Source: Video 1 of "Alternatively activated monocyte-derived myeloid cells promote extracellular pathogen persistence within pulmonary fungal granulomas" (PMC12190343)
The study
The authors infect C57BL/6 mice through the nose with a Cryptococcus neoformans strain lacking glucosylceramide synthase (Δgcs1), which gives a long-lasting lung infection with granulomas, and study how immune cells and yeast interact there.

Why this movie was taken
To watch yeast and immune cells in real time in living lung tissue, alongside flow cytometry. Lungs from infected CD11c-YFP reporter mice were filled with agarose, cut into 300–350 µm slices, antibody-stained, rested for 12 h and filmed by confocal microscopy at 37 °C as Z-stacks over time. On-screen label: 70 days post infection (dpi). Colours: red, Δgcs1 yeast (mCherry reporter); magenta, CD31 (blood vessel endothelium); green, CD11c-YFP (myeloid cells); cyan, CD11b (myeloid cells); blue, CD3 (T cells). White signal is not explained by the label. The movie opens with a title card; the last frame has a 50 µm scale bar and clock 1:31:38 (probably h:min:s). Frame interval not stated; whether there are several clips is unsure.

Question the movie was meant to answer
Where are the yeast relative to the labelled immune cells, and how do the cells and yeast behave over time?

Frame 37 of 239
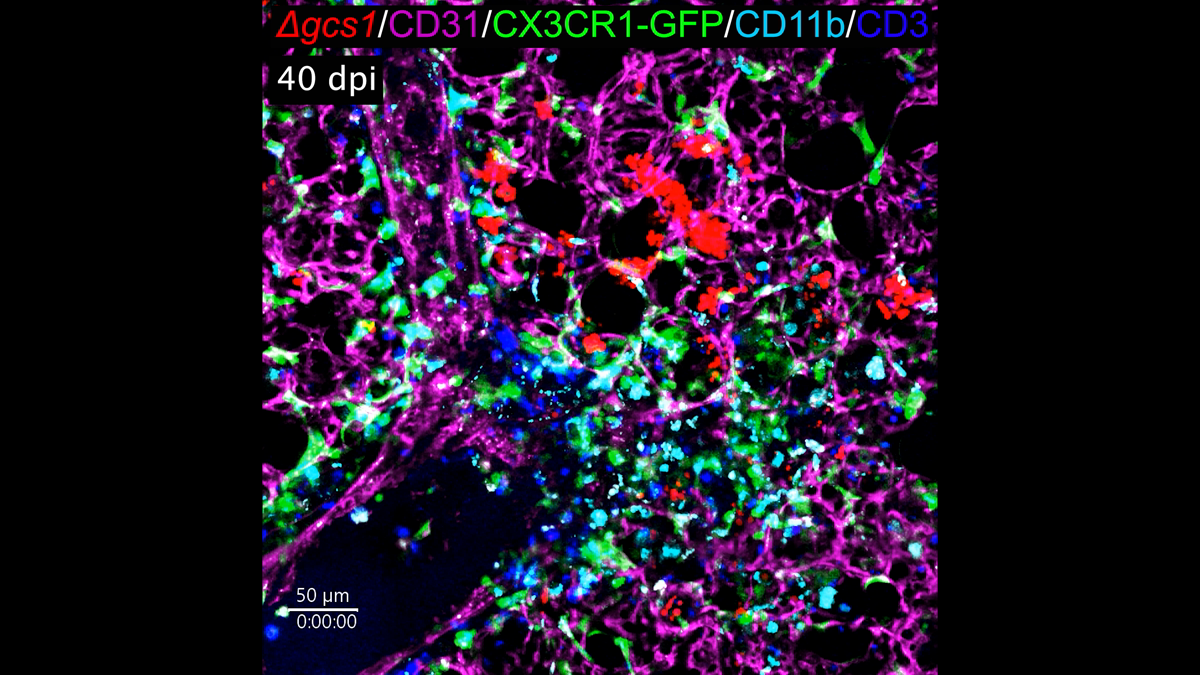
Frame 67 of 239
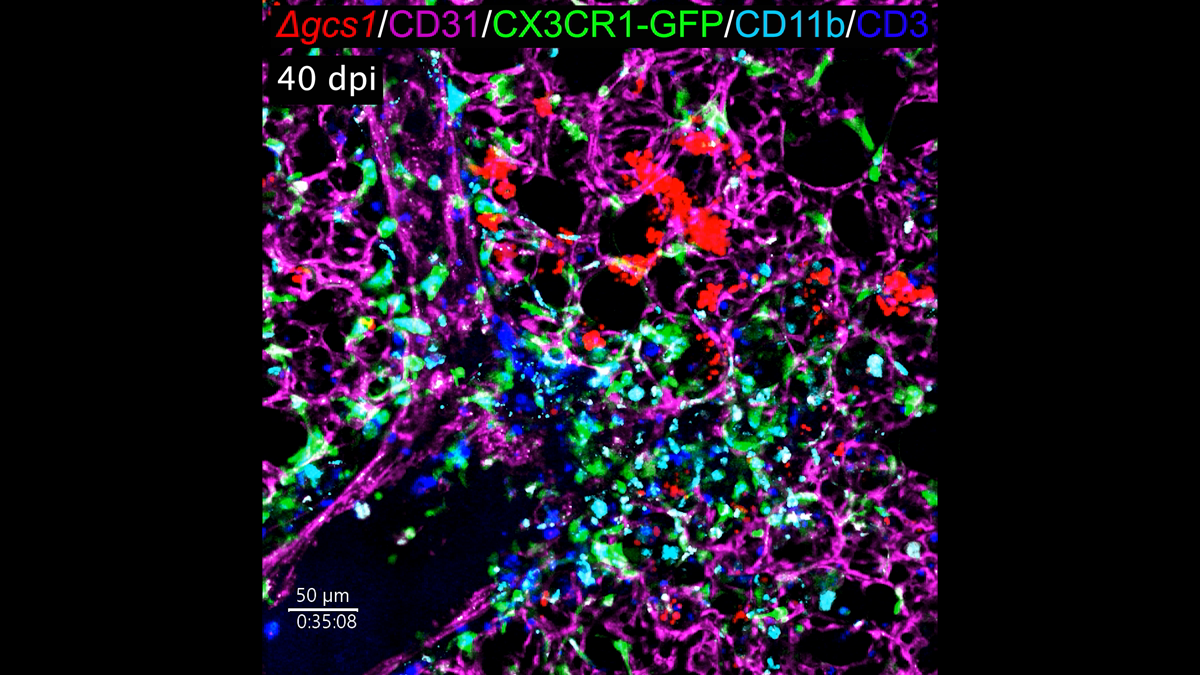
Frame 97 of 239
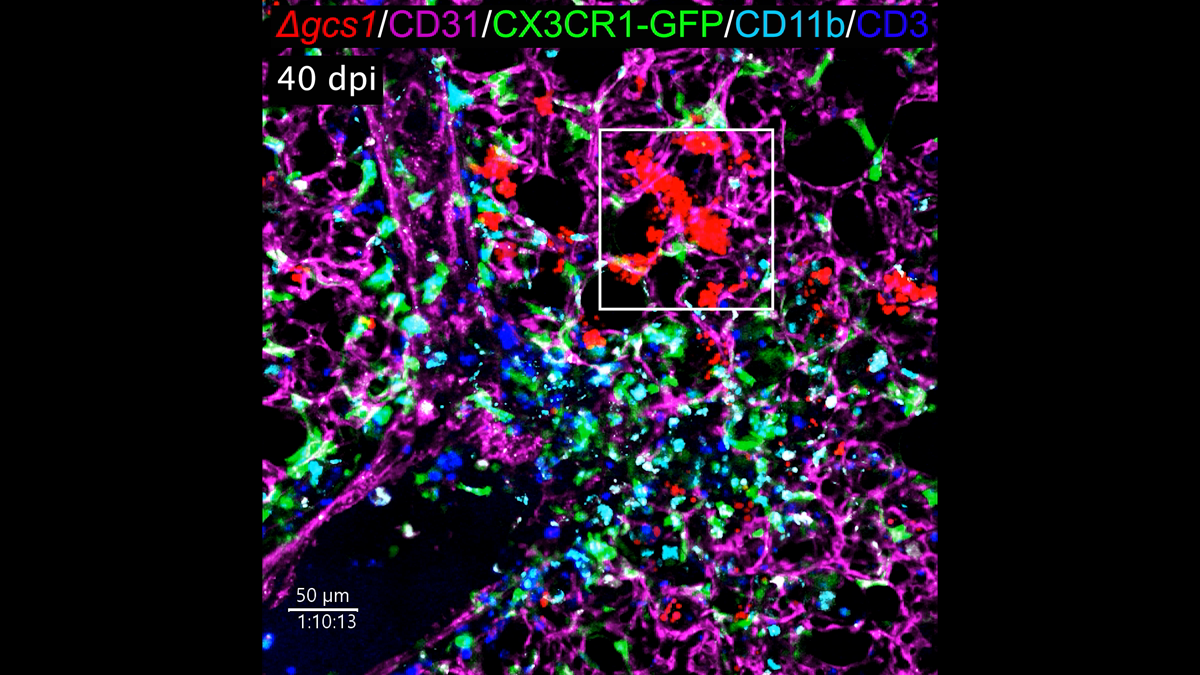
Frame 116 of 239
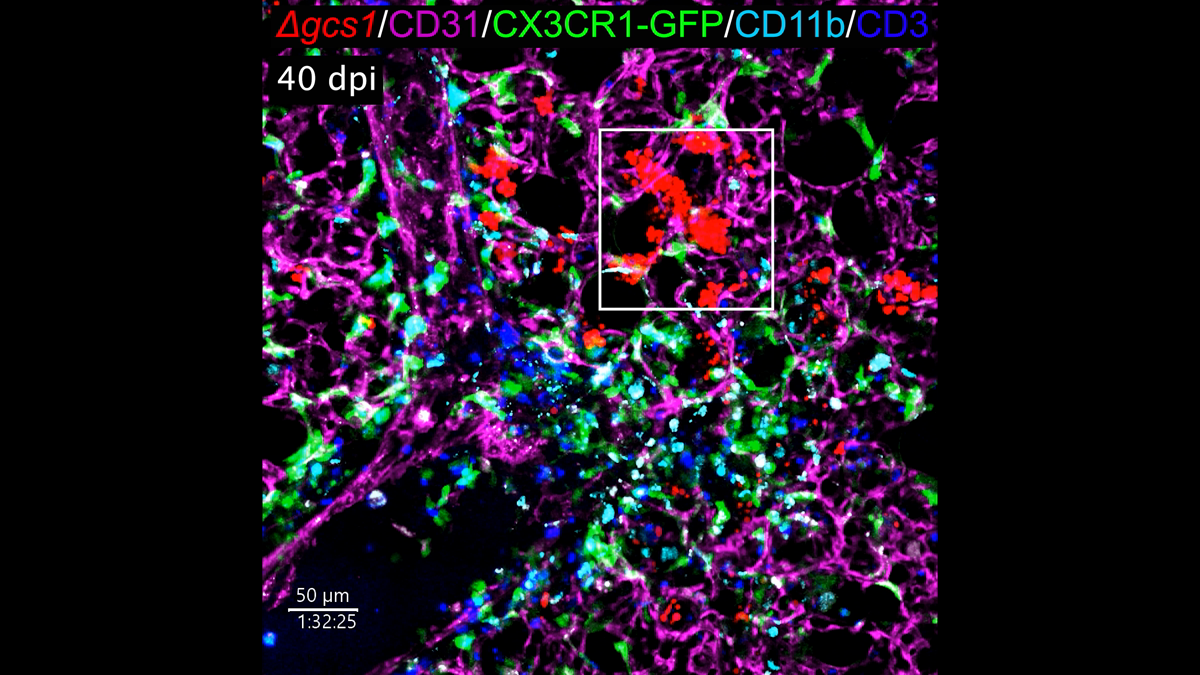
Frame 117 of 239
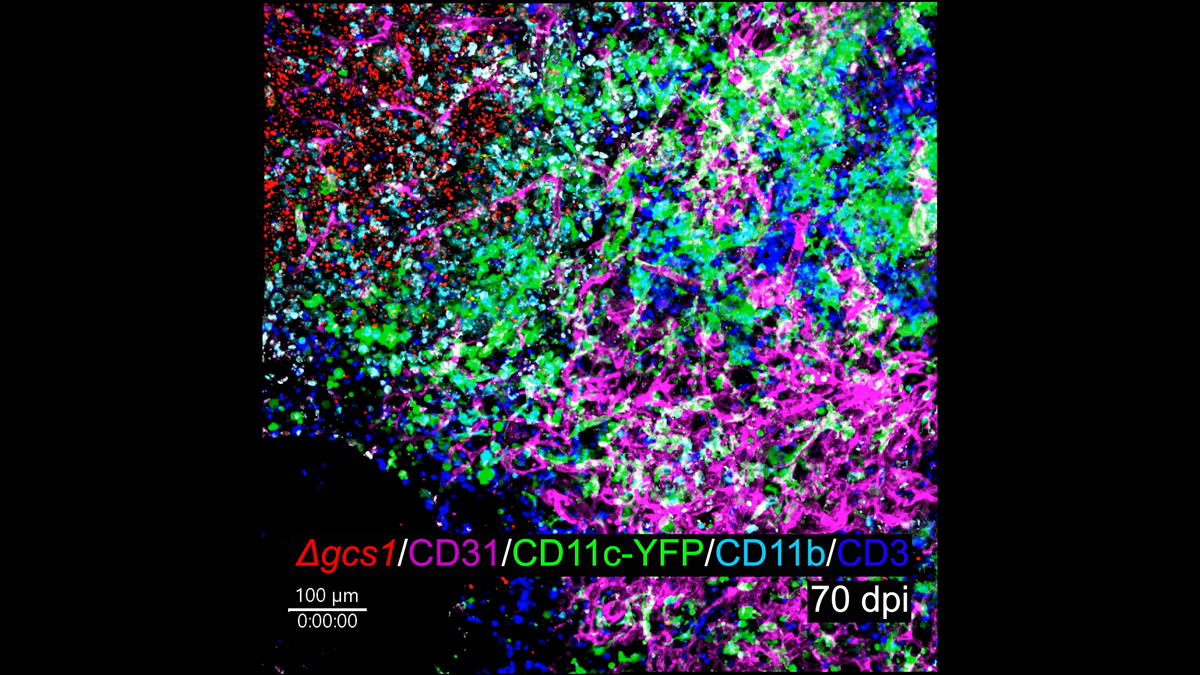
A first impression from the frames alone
Yeast cluster size is inversely related to local leukocyte density within one field. Seen: the biggest, densest mCherry clusters lie along open alveoli with a preserved CD31 mesh and few CD11b or CD3 cells. Inside the infiltrate, yeast are smaller groups or singles. Both patterns hold for 92 min, so the gradient is not a moment of sampling. Inference: the clusters may be reservoirs, perhaps in CX3CR1-negative alveolar macrophages, that provoke little recruitment. Alternatively, the infiltrate may already have broken up or reduced clusters that once sat there. The two readings predict opposite orders of events.

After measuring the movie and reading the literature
Largest yeast clumps lie outside the immune-cell infiltrate
In one living slice of infected mouse lung, all six of the biggest fungal clumps lay outside the most immune-cell-crowded quarter of the field, but six clumps in one field could do this by chance, and no general link between clump size and immune-cell density was shown.

A general rule that yeast clusters shrink as leukocyte density rises was tested and is not supported; a cause could not be tested. What remains is an arrangement in one field.

Forty days after infection with the gcs1 mutant, the slice in Video 1 shows two neighbouring settings. Beside a large lumen is a dense mix of CD11b+, CX3CR1+ and CD3+ cells. Above it lie open alveoli outlined by CD31 vessels, where yeast form packed clumps.

The first reader's picture is right at its extreme. Six of six objects above 200 um2 lie outside the leukocyte-richest quarter of the field, which by chance has p = 0.11. The largest covers about 1,600 um2 and keeps that size for 92 minutes. Inside the infiltrate nothing exceeds about 160 um2 in seven of seven sampled frames. Colour overlap could have produced this, since pasted clusters lose two thirds or more of their size by the plain threshold. A colour-blind mask recovered pasted clusters and still found no big clump there.

The evidence for a graded relation is mixed and fails the stricter test. Objects are smaller inside the infiltrate in five of seven frames by a rank test, but the frames are one field and the mask leans that way. Correlations are -0.12 to -0.28 and do not beat shifted density maps (p 0.06-0.40). Within 10 um the sign is positive, and the six biggest clumps have as many leukocytes at their edge as the rest. Clusters of at least 120 um2 are not detectably rarer inside (2 of 14 against 8 of 34). Video 2's 40 dpi clip shows a weak trend, significant in one of five frames.

The simplest account, inferred, is geometric: extracellular yeast stay together in open air space and are scattered where cells fill the tissue. The paper finds nearly all yeast extracellular, and a 1,600 um2 clump cannot sit inside one macrophage. Whether clumps go unnoticed, or the infiltrate has already reduced those it met, is undecided.

The paper uses this movie to show that yeast lie outside myeloid cells, and reports STAT6-driven myeloid exclusion. I found no cluster-size analysis. Uninflamed, yeast-filled alveoli are known with C. gattii, and wild-type yeast with and without inflammatory cells in one infection, where large aggregates drew neutrophils. The original gcs1 papers could not be opened. What is left is a modest new case of a known kind.

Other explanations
1. Early or late stage: the infiltrate has already dispersed or killed clusters that once stood there (about 15%). For: only small groups are left there; lung CFU falls after 35 dpi (Fig. 1c); at 70 dpi no cluster is above about 210 um2. Against: no break-up was seen; the largest clump's area is flat over 92 min. The clip cannot give the order of events.

2. Quiet reservoir: clumps provoke little recruitment, through capsule/GXM or STAT6-driven myeloid exclusion (about 15%). For: low leukocyte cover around the one largest clump; the paper's STAT6 exclusion (Fig. 6); yeast-filled, uninflamed alveoli with C. gattii JP02. Against: the six biggest clusters together have as much leukocyte cover within 10 um as the rest; cells touch some; in lethal KN99alpha infection large aggregates are associated with many neutrophils. Viability, capsule and macrophage markers are absent, so it is untested.

3. Display or segmentation artefact (about 8%). For: the threshold loses two thirds or more of a pasted cluster in infiltrate. Against: the colour-blind control recovers pasted clusters and finds none there. Uneven depth, projection and antibody penetration cannot be tested from this file.

4. Clusters held inside CX3CR1-negative alveolar macrophages (about 2%). Against: the largest clump, ~1,600 um2, is far bigger than a macrophage (established knowledge), and the paper finds about 98% of yeast extracellular. Smaller groups cannot be tested here.

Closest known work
Nearest: PMC4701946 (opened): C. gattii JP02 fills mouse alveoli with no inflammatory infiltrate, while H99 yeast sit only in nodular lesions. Same contrast, but between species, by histology at 2 weeks. Left as new: both settings side by side in one living gcs1 field at 40 dpi, stable for 92 min.

PMC8847453 (opened): in lethal KN99alpha infection, cryptococci 'with or without associated inflammatory cells' are spread through the lung, and large aggregations are associated with many neutrophils. Same mixed picture in one infection; the aggregate result runs against the claim.

PMC12190343 (source; opened): same slices; extracellular yeast and myeloid exclusion; no cluster-size analysis found.

PMC11796415 (opened): yeast in alveolar spaces without active response at 10 dpi, granulomas by 60 dpi, in another strain; a sequence in time rather than side by side.

PMC9202370 (opened): WT inflammatory foci at 7 dpi fail to contain all fungal cells; mar1 mutant foci are surrounded by mostly normal lung.

PMC7522366 (review, opened): gcs1 granulomas described as containing the yeast; no alveolar clumps in the passages read.

PMC1466548 and PMC2044542 (original gcs1 papers): not open, so an earlier description there cannot be excluded.

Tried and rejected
- Correlation of cluster area with leukocyte cover in edge rings of 10, 20 and 40 um: weak, sign depends on ring; six biggest clusters no emptier than the rest at 10 um.
- Threshold and closing sweep with toroidal-shift null: one-sided p never below 0.06.
- Kernel sweep and dropping the largest or smallest objects, two frames: shift p 0.10-0.40.
- Mann-Whitney inside versus outside: below 0.05 in 5 of 7 frames, but frames are not independent, objects are not spatially independent, and the mask is biased towards this result; not taken as proof.
- Plain colour threshold as sole basis: rejected after the transplant control; replaced by the solid red-channel mask.
- Change over time in the largest cluster: area flat to about 6%, no break-up. Leukocyte cover 10-20 um away is 5-10% early and 12-15% late; one cluster, not claimed.
- Template match of Video 2's 40 dpi clip to this field: 0.18 or less near the expected scale, positive control 0.69; a score of 0.29 in a check was at the wrong scale.

